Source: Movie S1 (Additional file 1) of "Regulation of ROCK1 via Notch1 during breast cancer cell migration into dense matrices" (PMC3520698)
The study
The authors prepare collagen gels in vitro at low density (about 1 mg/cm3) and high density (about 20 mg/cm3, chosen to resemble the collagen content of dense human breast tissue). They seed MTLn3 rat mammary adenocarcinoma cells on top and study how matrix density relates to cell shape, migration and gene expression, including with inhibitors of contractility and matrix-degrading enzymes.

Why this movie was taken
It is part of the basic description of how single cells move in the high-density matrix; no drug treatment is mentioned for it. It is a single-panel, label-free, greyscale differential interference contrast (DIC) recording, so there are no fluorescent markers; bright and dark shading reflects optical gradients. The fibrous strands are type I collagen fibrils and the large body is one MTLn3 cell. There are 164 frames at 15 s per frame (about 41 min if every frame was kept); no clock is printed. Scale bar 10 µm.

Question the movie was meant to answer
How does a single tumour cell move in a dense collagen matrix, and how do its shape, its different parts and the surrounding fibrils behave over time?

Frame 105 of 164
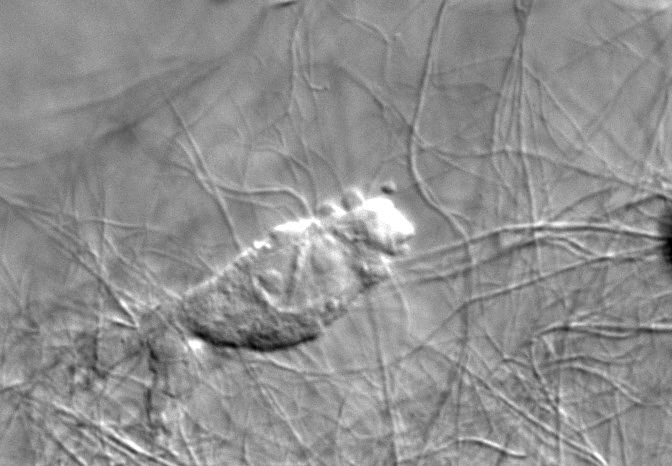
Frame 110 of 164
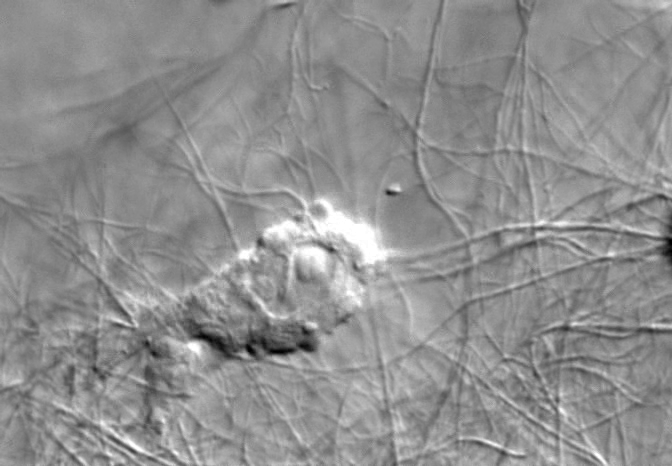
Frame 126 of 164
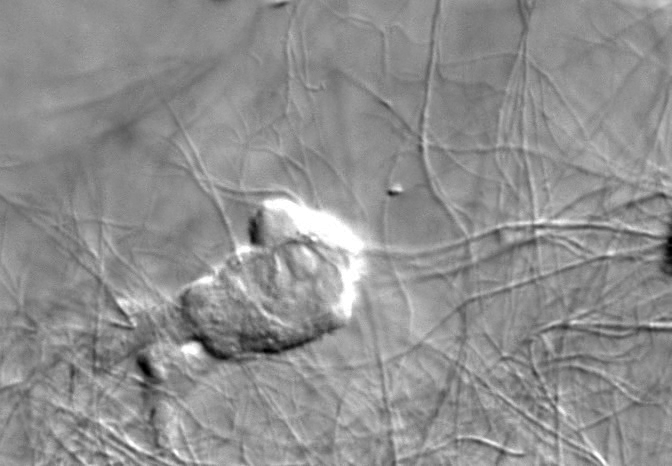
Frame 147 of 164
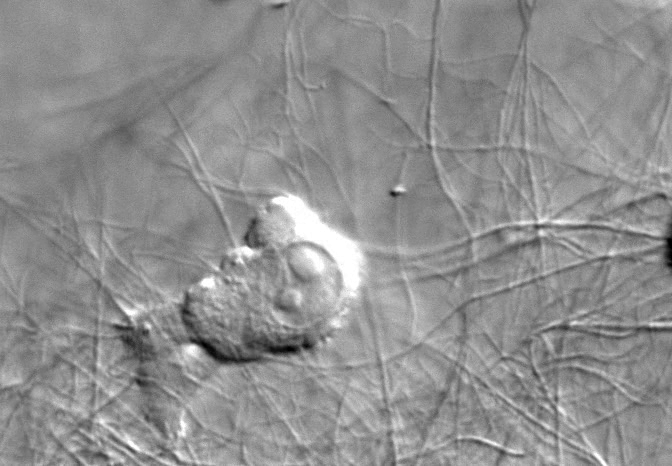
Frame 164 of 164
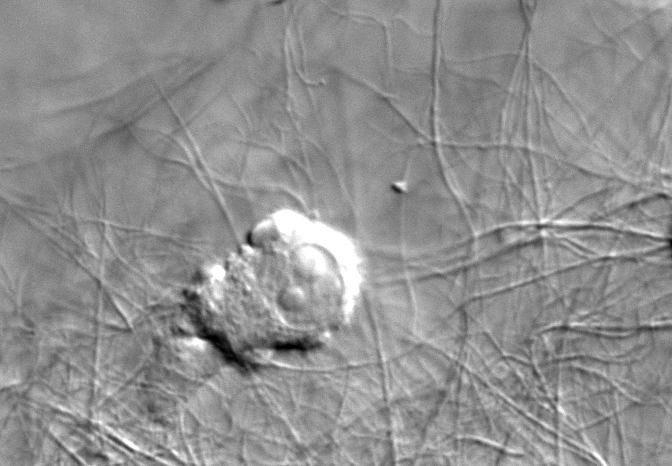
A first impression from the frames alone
Released collagen seems to creep back at a nearly steady rate for about 14 min after a short faster phase. Seen: the bowed fibril begins to spring back at about frame 103. The notes give about 0.6 µm in 75 s (frames 105-110), then about 0.7-0.8 µm in 4 min, 1 µm in 5.25 min and 0.7 µm in 4.25 min. The later rates are similar (roughly 0.16-0.2 µm/min) and do not visibly decay, although the rear is by then several µm away. Inference: one elastic spring would relax quickly and then level off. A near-constant drift could come from very slow viscoelastic or poroelastic recovery, sliding at fibril crossings, residual strands being let go gradually, or a pull from beyond the field, where a dark object sits at the edge next to the same fibril network. The notes call this simple recoil. The measurements are coarse, so linear versus decaying drift is unsettled.

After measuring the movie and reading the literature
Released collagen fibril returns, fast then slowly
In one movie, one collagen fibril bent by a tumour cell moves back quickly for about two minutes after the cell's rear pulls away and then creeps on unevenly for at least thirteen more; the slow part is real, but not clearly steady, and its cause was not tested.

The tests that would decide the cause, acute detachment, ablation or a second movie, cannot be run: the only other file is the same movie. What follows is one fibril beside one cell.

As the MTLn3 cell drags its rear forward, it draws a collagen fibril 1.6 µm with it (frames 85-103). The fibril then turns and moves back 3.6 µm in 15 minutes. Three of three still fibrils tracked the same way moved no more than 0.03 µm, so this is not drift. The reader's long slow phase is real.

Is it steady? The belly moves at about 0.6 µm/min at first, then 0.15-0.29 with two re-accelerations, ending near 0.1. The last half is slower than the preceding one in 5 of 5 rows. Whether the late course is straight or decaying depends on where one measures: decay is favoured nearer the upper anchor from frame 110, whereas the belly does not distinguish. The reader's claim that one simple spring cannot explain it is only partly borne out. When neighbouring frames' correlated errors are allowed for, a two-part curve is needed on the belly, but a single exponential of about 10 minutes remains adequate at both upper points. My first, simpler fits had overstated this.

The rear edge nearly stops at frame 113, so most creep happens beside a stationary rear. Displacement falls with distance from the cell, and three quarters of it remains after subtracting a neighbouring bundle, favouring a local recovery over a pull from the dark edge object.

Two findings go against plain recovery. Nine of ten surrounding patches speed up, not slow down, in the last six minutes, and in four of four rows the fibril finishes beyond every earlier sampled position back to frame 10. The cell was already there at frame 1, so earlier strain may be unwinding, but gradual release by remaining strands or a late outside pull are not excluded.

My best account, about even odds, is ordinary collagen relaxation on several timescales. Cell-free gels recover with about 30-second and roughly tenfold slower components (PMC5635002), and rear recoil or relaxation is described in other migrating cells. The mechanism here is inference.

The source paper shows this cell in Fig 2C up to 28'45" and measures bulk rheology; in the passages, figures and supplements I opened it reports no fibril recoil. A modest, single example of known collagen mechanics.

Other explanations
1. Gradual letting-go by residual strands, or slip at crossings, as the main cause (about 28%). For: two re-accelerations; strands and a beaded thin fibril still link rear halo, bundle and crossing; knot x=505,y=240 co-varies with the fibril after frame 115, r=0.69 (few independent points). Against: no detachment or slip seen; the knot is the one of 10 patches that slowed late.

2. Pull from beyond the field (dark edge object), at least as a late contribution (about 12%). For: late speed-up in 9 of 10 patches; end positions beyond earlier ones (cable x=630 0.55 vs at most 0.07 µm at sampled frames); the object retreats after frame 96. Against: motion decreases toward it; its visible area is smallest both in the fibril's pause (116-121) and in a fast stretch (151), so no consistent relation. The area beyond the edge is unseen.

3. One slow elastic/viscous exponential, time constant about 10 min (about 8%). For: adequate at y=100 and y=120 with AR(1) errors. Against: worse on the belly by 7.7 AICc.

4. Drift, focus or tracking artefact (about 2%). Against: 3 of 3 still-fibril controls, kymographs.

5. Poroelastic flow: not separable from the slow phase here.

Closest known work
Nearest, opened: PMC5635002 (passages). Cell-free collagen released from small strain relaxes with one time of about 30 s; from 20% shear, with two (about 30 s and about ten times longer); slow time and residual strain grow with hold time. Same: minutes-long recovery of collagen, faster then slower. Differs: bulk gel at 1.5 mg/ml after an imposed step; here one fibril beside a moving cell in a gel described as about 20 mg/cm3, release not a step. Left as new: only a fibril-level time course after natural rear withdrawal, with two re-accelerations, n = 1.

PMC6414652 (opened): trailing-edge adhesion failure gives sudden recoil in synthetic fibres; no slow phase in the passages read.
PMC9098560 (opened): relaxation of collagen at the rear after detachment in bladder cancer cells, at 10 min steps.
PMC6472805 (opened): partial recovery after decellularisation, endpoints rather than a fibril time course.
PMC7500532 (opened): collagen microtissues recover as stretched exponentials.

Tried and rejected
Withdrawn: 'one exponential loses at every point', because AR(1) fits leave it adequate at 2 of 3 tested positions. Withdrawn: the synthetic test as tracker validation; it searched around the true answer and is replaced by 3 still-fibril controls. Withdrawn: 'nearby fibrils show fast then slow creep' as support without a count; it is 7 of 10, and 9 of 10 speed up late.

Failed or unusable: global registration (library argument); S5.avi as a repeat (same file); patch tracking of several bundles before about frame 20 (correlation 0.08-0.6); first rear-edge tracker, which jumped between objects (second in a check used); row y=225 (loses lock near frame 156) and y=210 (low correlation late), checks.

Against a common cause: after frame 115, velocity correlation of fibril with network patches is -0.29 to 0.26, except the knot (0.69) and the fibril's own crossing (0.90).

Cannot be run: acute detachment or laser ablation, wider field, second movie. Vertical motion of the slanted fibril may add about 0.2 µm to row readings (inference). Nine literature searches gave no closer fibril-level match among titles and openings.

